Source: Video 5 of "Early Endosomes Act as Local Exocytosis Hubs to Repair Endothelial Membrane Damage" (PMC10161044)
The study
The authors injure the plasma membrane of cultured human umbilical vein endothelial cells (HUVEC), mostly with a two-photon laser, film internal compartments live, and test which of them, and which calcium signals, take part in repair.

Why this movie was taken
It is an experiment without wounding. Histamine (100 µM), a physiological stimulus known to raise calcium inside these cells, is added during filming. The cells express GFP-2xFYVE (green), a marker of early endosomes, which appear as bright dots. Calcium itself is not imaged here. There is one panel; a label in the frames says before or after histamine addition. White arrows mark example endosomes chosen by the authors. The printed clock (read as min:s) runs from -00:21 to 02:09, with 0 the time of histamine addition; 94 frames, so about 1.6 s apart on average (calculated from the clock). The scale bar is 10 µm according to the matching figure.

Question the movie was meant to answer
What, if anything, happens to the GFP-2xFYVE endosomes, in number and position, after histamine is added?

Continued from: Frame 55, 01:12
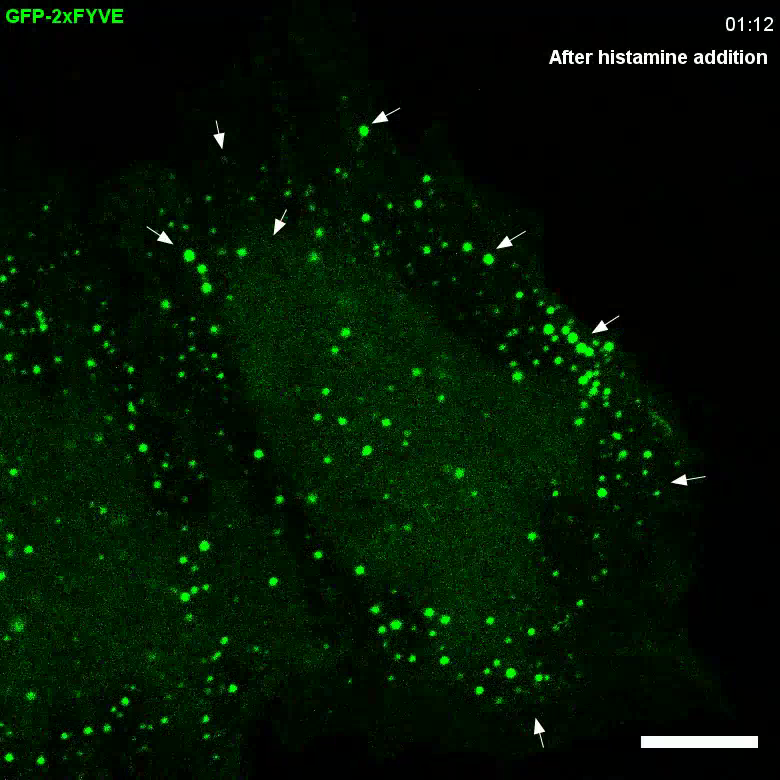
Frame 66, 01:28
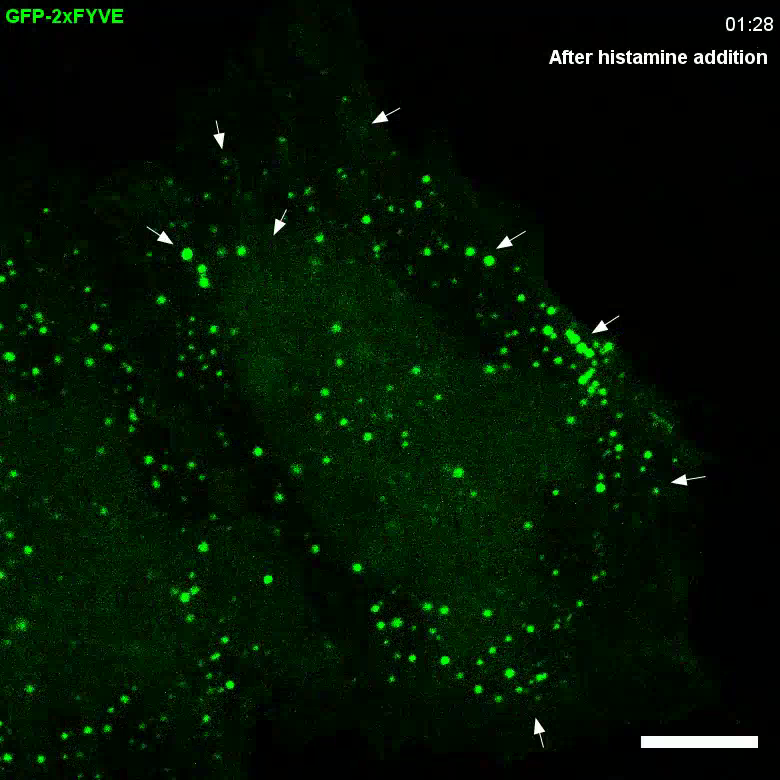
One early endosome now loses its signal selectively. The single body at the arrow nearest the upper border, probably formed by the former pair, stays bright to 01:17, dims in place by 01:20, is barely detectable at 01:22 and is almost at background by 01:28. Larger endosomes a few micrometres away stay bright, a small one beside it stays visible, and it does not visibly travel sideways first, so a general focus shift explains this poorly. Fusion with the plasma membrane would dilute its PI3P and release the probe; PI3P turnover, or a local move in depth, could look the same. The fade takes several seconds and leaves a blurred patch of the endosome's own size for part of it, which suits a move in depth at least as well. It is a candidate for a histamine-linked fusion, but its timing alone cannot prove a cause.

The small endosome at the leftmost upper arrow does the opposite: undetectable until about 01:16, it returns faintly at its old place from about 01:20. It had therefore probably not fused with the plasma membrane.

Elsewhere the population largely persists. An endosome beside the free-edge group moves about 2.4 µm inward over 16 s, and a few over the thick body fade. Within that group, neighbours draw closer and look elongated, so they may be docking or overlapping. There is still no collective loss or movement toward the border.

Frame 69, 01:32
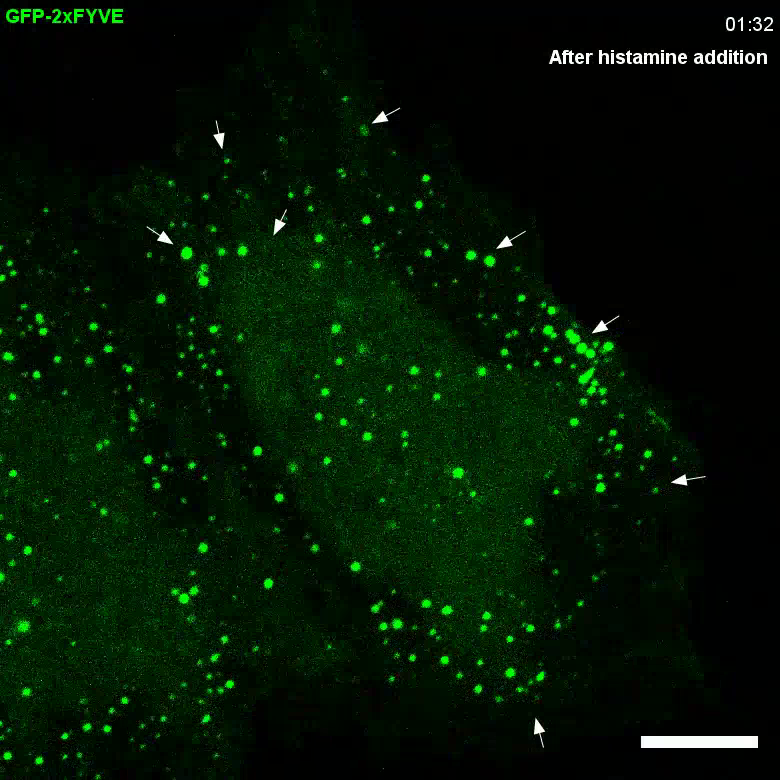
The endosomes recover signal together between 01:29 and 01:32, and this weakens my best candidate for fusion. Small endosomes over the thick body sharpen, the one at the leftmost upper arrow becomes clearer at its old place, and the cytosolic haze brightens with them, so focus has probably shifted back, as at 01:12.

With that recovery, a dim, diffuse body reappears beside the arrow nearest the upper border, about where the endosome was lost by 01:28. I called that loss poorly explained by focus, but complete fusion with the plasma membrane is now less likely. The same endosome probably shifted in depth. It may also have partly lost and regained PI3P, or a different endosome may have arrived.

Directed traffic continues. Near the lower margin, a small endosome is in the middle of a run toward the cell centre and covers about 2 µm in these 4 s, roughly 0.5 µm/s, passing close to a larger one; that again suits a motor on a microtubule. At the edge of the thick body, inward from the free-edge group, another moves about 0.6 µm toward the centre. The free-edge group and the larger endosomes keep their layout, so 92 s of histamine still brings no collective loss or recruitment to the border.

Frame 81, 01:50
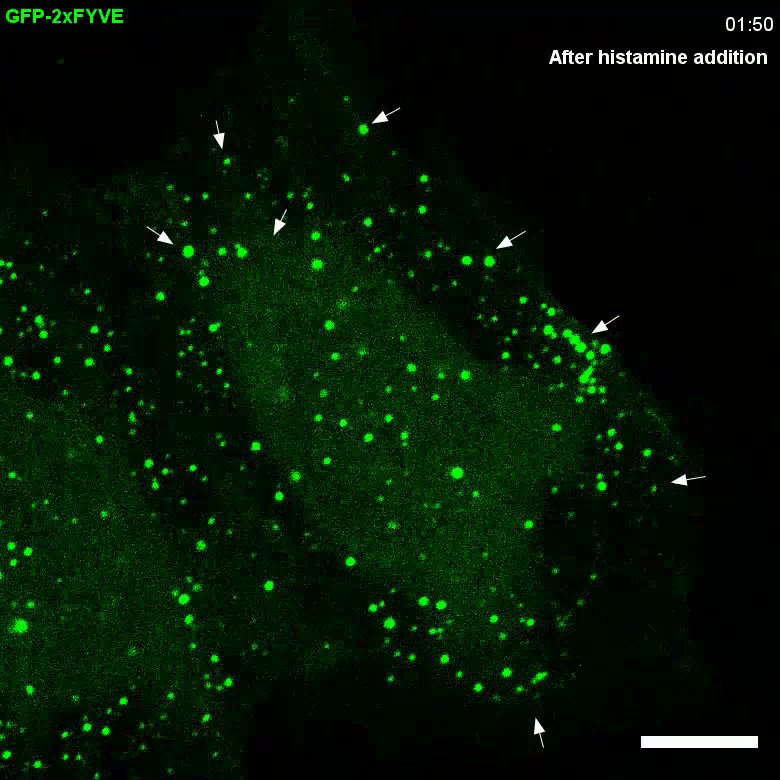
The early endosomes still show no collective loss 110 s into histamine, and both arrowed endosomes that had disappeared near the upper border are back. The uppermost one brightens gradually from the dim body seen at 01:32 and is compact and bright again by 01:50. The small one at the leftmost upper arrow regains its resting brightness at its old place over the same interval. This effectively withdraws my 01:28 suggestion: a vesicle that had collapsed into the plasma membrane would not regain its shape in place. A depth change or temporary PI3P loss fits better, with replacement by another endosome less likely.

Two small endosomes near the lower margin make clear directed runs toward the cell centre. The one already running at 01:32 covers a further 3 µm or so in about 5 s and blurs from view by 01:37, probably by changing depth. The other starts at about 01:37, covers about 3.4 µm in 7 s and stops beside two others. About 0.5 µm/s in both suggests microtubule transport, as before histamine.

Also there, two neighbouring endosomes meet, look elongated to about 01:44, then become one round body by 01:47 that stays round. They have probably fused with each other, although overlap remains possible. Inward from the free-edge group, one endosome moves about 1.4 µm toward the centre after 01:41. Traffic therefore continues without recruitment to the border.

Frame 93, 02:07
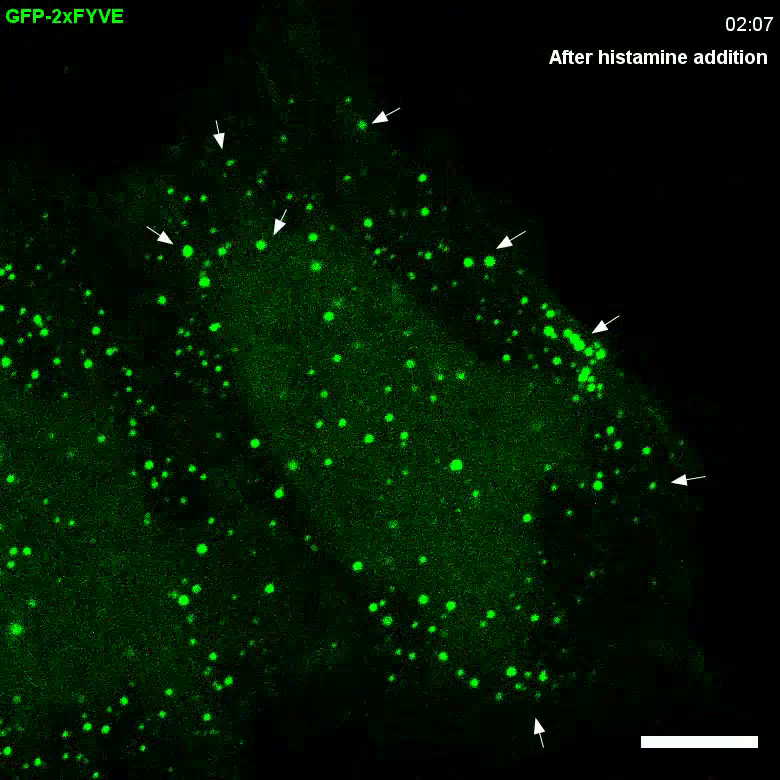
The endosome population remains nearly steady 127 s into histamine, with no collective loss or movement toward the cell border. The clearest movement is at the upper edge of the thick cell body: a large endosome lingers near the arrowed row, then covers about 1.7 µm, much of it between 02:02 and 02:04, back toward the arrow that has had no endosome at its tip. It can be followed continuously since it moved the other way at 00:32, so it has switched direction, probably under opposing motors.

Contacts still form and break. Over the lower part of the cell body, two endosomes approach each other, look like one elongated body at about 01:56 to 01:59, and are two again by 02:02, so that meeting did not end in fusion.

Signal is lost and gained individually. Over the thick body, one bright endosome dims sharply between 02:00 and 02:02 but leaves a faint body that drifts inward, and another closer to the free edge fades while shifting inward. The uppermost arrowed endosome dims again while staying visible. Depth changes or PI3P turnover could explain these; a surviving remnant argues against complete fusion with the plasma membrane. The free-edge group keeps its layout.

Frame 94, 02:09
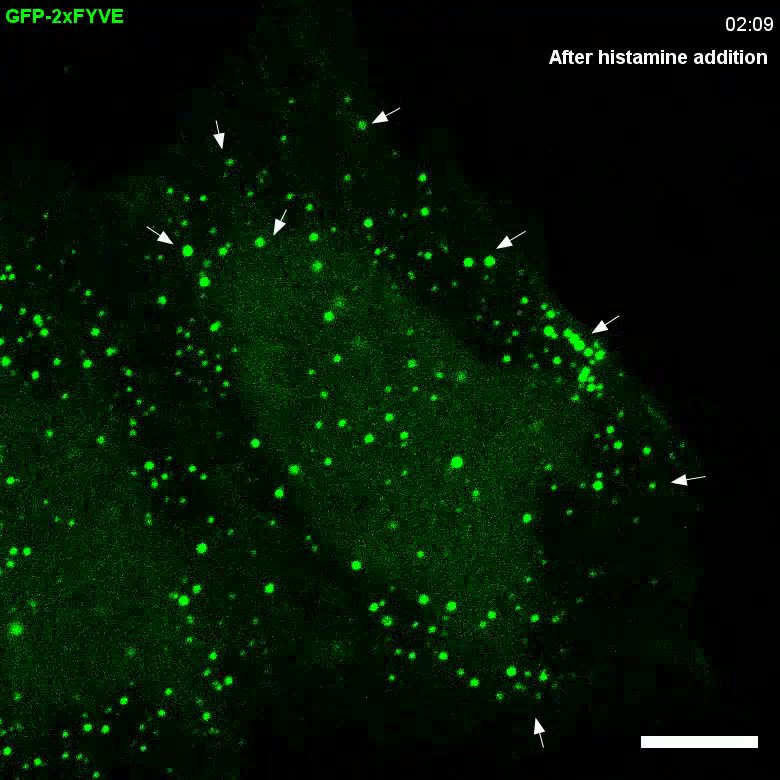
The early endosomes end the recording, 129 s into histamine, much as they rested before it: the last 2 s bring only sub-micrometre jitter and flicker. One endosome at the edge of the thick cell body brightens while another toward the free edge dims, probably from small changes in depth. The arrowed endosomes still visible at 02:07, the pair behind the free edge and the dense group beside it all persist.

Over the whole movie, endosomes travelled, met and sometimes probably fused with each other, but showed no collective loss or recruitment to the border. In other HUVEC work, histamine triggers exocytosis of Weibel-Palade bodies, so these early endosomes probably do not respond to the same signal in that way, and wounding may supply a stronger or more local calcium rise. Calcium was not imaged here, however, and one drifting focal plane cannot exclude a few individual fusions with the plasma membrane.

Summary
These unwounded endothelial cells keep well over two hundred detectable PI3P-rich early endosomes, which carry on local traffic throughout. Before histamine (-00:21 to -00:02) most jitter in place, while a few run about 3 µm at 0.4 µm/s or faster, probably by motors on microtubules. The abrupt blanking at 00:04 largely reverses by 00:07 and is best explained by lost focus, which settles only by about 00:30. After histamine, similar runs continue (00:32, 00:49, and two toward the cell centre between 01:26 and 01:45). A central row of three gathers into one body by about 00:41. It blurs at 00:57 to 01:10, with a second faint body beside it until about 01:28, and one large body is there at 02:09. The uppermost arrowed pair draws together and is a single round body from about 01:13. Some endosomes have therefore probably fused with one another, while other contacts come apart. Dots and cytosolic haze fade together from 00:49 and recover together at 01:12 and 01:32, pointing to focus rather than PI3P loss. Two arrowed endosomes disappear and return in place: the one at the leftmost upper arrow is lost by 00:54, and the uppermost one nearly so by 01:28; both are bright by 01:50.

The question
After histamine, the GFP-2xFYVE endosomes show no lasting fall in number and no recruitment to the cell border. Automated spot counts average about 286 before histamine, drop to about 245 during the dim period at 00:54 to 01:10, and average about 302 from 01:47 to the end. The same counting method applied to the paper's wounding movie falls from about 350 to 210 within 20 s, so a loss of that size would have been seen here. Spots within 3 µm of the free edge drift down from about 24 to 16, partly perhaps through focus, which is the opposite of recruitment. At 02:09 endosomes lie at or near all eight arrows, though some are dim. The movie answers clearly for a large, rapid response and only partly for a subtle one: it follows one drifting focal plane, has a short baseline, no vehicle control and no calcium readout. A few fusions with the plasma membrane, or a response after 129 s, cannot be excluded.

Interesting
Endosomes of the central cell creep inward, by a median of about 0.6 µm from -00:21 to 02:09, and more than a third of those followed exceed 1 µm. Those in the lower half move up, while the neighbouring cell's move down, so simple stage drift is unlikely. The rate is about the same before histamine (0.2 µm/min) as after (0.25 µm/min), so nothing here shows that histamine drives it; ongoing retrograde transport or cortical tension are possible. A longer baseline, with vehicle and dynein or myosin inhibitors, would test it.

The central row and the uppermost pair suggest endosomes fusing with each other. I am moderately confident, more so for the pair, which stays single and round, but membranes are unresolved. Mixing of two differently labelled cargoes would test fusion, and vehicle would show whether histamine changes its rate.

Two arrowed endosomes lose and regain signal in place over roughly 20 s to a minute. This could be PI3P cycling, but a change in depth is more likely. Fast volumetric imaging with a second, PI3P-independent endosome marker would separate them.

